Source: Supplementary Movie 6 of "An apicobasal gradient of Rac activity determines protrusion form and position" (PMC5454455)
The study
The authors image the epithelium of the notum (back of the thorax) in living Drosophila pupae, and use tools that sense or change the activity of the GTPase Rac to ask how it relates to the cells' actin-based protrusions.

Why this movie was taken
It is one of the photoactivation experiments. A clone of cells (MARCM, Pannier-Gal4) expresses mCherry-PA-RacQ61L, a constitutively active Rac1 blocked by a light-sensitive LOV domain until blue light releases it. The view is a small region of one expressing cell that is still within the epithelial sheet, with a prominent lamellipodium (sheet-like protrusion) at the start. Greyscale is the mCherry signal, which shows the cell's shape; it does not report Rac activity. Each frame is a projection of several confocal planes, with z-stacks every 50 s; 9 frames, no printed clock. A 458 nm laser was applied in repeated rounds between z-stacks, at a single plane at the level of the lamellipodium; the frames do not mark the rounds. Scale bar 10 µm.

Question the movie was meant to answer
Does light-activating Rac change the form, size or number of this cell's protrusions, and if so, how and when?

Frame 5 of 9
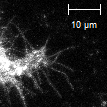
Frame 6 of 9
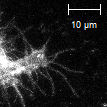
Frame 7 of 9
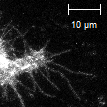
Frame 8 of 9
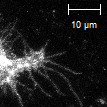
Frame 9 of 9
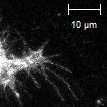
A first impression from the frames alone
Filopodial length falls late while the sheet stays lost, so protrusion form and protrusion length appear to be uncoupled. Seen: filopodia lengthen in frames 5-7, net length levels off in frame 8 and most shorten in frame 9, yet the arm stays narrow and no broad sheet returns. If falling Rac activity alone reversed the switch, the sheet might be expected to recover as filopodia shorten. Inference: a switch with memory could set form while a separate, exhaustible supply or tip factor sets length. The filopodia may instead be ending a normal lifetime, or the sheet may simply recover later than the movie lasts.

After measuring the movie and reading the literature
Filopodia shorten late but the sheet stays small
In one fly cell with Rac switched on by light, four of five traced thin protrusions that replaced a sheet shorten in the last frame without the sheet returning, which fits ordinary turnover and gives no test of a memory switch.

First, what is missing. Memory needs Rac to be lowered and measured; this movie has no Rac readout, no marked light step-down and ends at frame 9. The observation is real in one cell; the interpretation is not supported.

An arm bearing a sheet narrows while filopodia grow from it. Five traced filopodia average 7.0, 9.8, 10.5, 12.0, 12.0 and 9.8 µm in frames 4-9; in the last step four of five shorten, by about 2.2 µm on average, in all nine settings, while one lengthens. The longest reaches the crop edge in frame 8. A detector using no hand traces also falls 20-35% in the last step, with a slight earlier decline in frame 8. Shafts do not fade. Arm area drops from 86 to about 47 µm² (57 scaled for fading) and does not recover; its last small rise is within scatter.

The first reader's contrast relied on falling Rac. Methods describe light after each of ten scans, so Rac is expected to stay active through these nine frames. A small sheet is then what a level rule predicts.

The filopodia do not act as one switch: they peak in frames 5, 7, 7, 8 and 9. Published rates are about 1.6 µm per 50 s, although two last losses are faster. Wild-type notum filopodia live about 500 s, against 400 s here. In one wild-type cell (Movie 3), total ridge length fell by 20% or more in 22-35% of 50 s steps, but the detector misses some visible filopodia, so this is weak support. Ordinary turnover is the best account (inferred, about 70%). A shared limit or tilt is possible because four shorten together.

Movie 5, one delaminated cell, partly repeats this. Reach of lower-right filopodia from a fixed point rises to 38 µm in frame 7 and is 27 µm in frame 11, unevenly, with no visible sheet re-forming there, while a new sheet grows upper right, 72 to 258 µm² over frames 6-11, as its legend says.

The paper plots most of it: in Fig. 4f (82 filopodia) mean length levels from round 5 while sheet area keeps falling. The group mean does not fall at round 9, which speaks against a general late shortening; the stills stop at t8, matching frame 8. What is left as new is one cell's last interval. The five minutes of dark imaging in the Methods could decide whether the sheet recovers when light stops.

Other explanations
1. Shared limit on actin or tip factors, or mechanical retraction of the arm (about 13%). For: 4 of 5 shorten together; total length declines over two steps; arm narrows; a published model balances tip supply against retrograde flow (PMC4939473). Against: D lengthens; A shortened while B and C grew; the population curve in Fig. 4f stays level to t9. Untested.
2. Tilt or focus change in frame 9 (about 12%). For: mostly one interval, projection only. Against: shafts stay as bright and tips end abruptly; stacks were 10-15 µm in the Methods. Not testable without z-stacks.
3. Switch with memory setting form (about 3%). For: sheet does not return as filopodia shorten. Against: nothing shows Rac was lowered, so memory is untested.
4. Fading, threshold or tracing artefact (about 2%). Against: nine settings and an identity-free detector agree.

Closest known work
Nearest: PMC5454455 (opened; source). Same experiment; Fig. 4f plots a length plateau with continuing sheet loss. Left as new: only that in this one cell 4 of 5 filopodia shorten in the last frame.
PMC3104346 (opened, passages): notum basal filopodia extend and retract, mean lifetime about 500 s; same structures, no Rac manipulation.
PMC4939473 (opened, passages): theory of filopodium length from actin supply and retrograde flow, with growth-retraction cycles; modelling only.
PMC4029798 (opened, passages): PA-Rac1 in PC-3 cells reversibly induces lamellipodia; opposite direction, no filopodium length.
PMC8042924 (opened, passages): PA-Rac1 in RPE1 needs continuous light, filopodia decrease and ruffles grow.
PMC4802415 (opened, passages): a real hysteresis test of Rac1/RhoA by stepped PAK inhibition; the kind of test missing here.
PMC8942371 (opened, abstract only returned): Rac1/RhoA timing limits protrusion lifetime.

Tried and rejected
Bleaching as cause: rejected, shaft and tip signal maintained.
Threshold choice: nine settings agree; identity-free ridge length agrees on the last-frame fall, but not on a flat frame 8.
Movie 5 lower-right sheet area by opening filter: stayed 97-134 µm² in frames 3-11 though the sheet visibly retracts, because cell body fills the sector; failed on a visible case, not used. The upper-right sector follows the visible new sheet.
Movie 3 lower-right window: the ridge detector gave near zero in frame 21 where two filopodia are visible; window not used, and it weakens the whole-field baseline.
Movie 4: no conversion to test.
Searches gave no closer match.

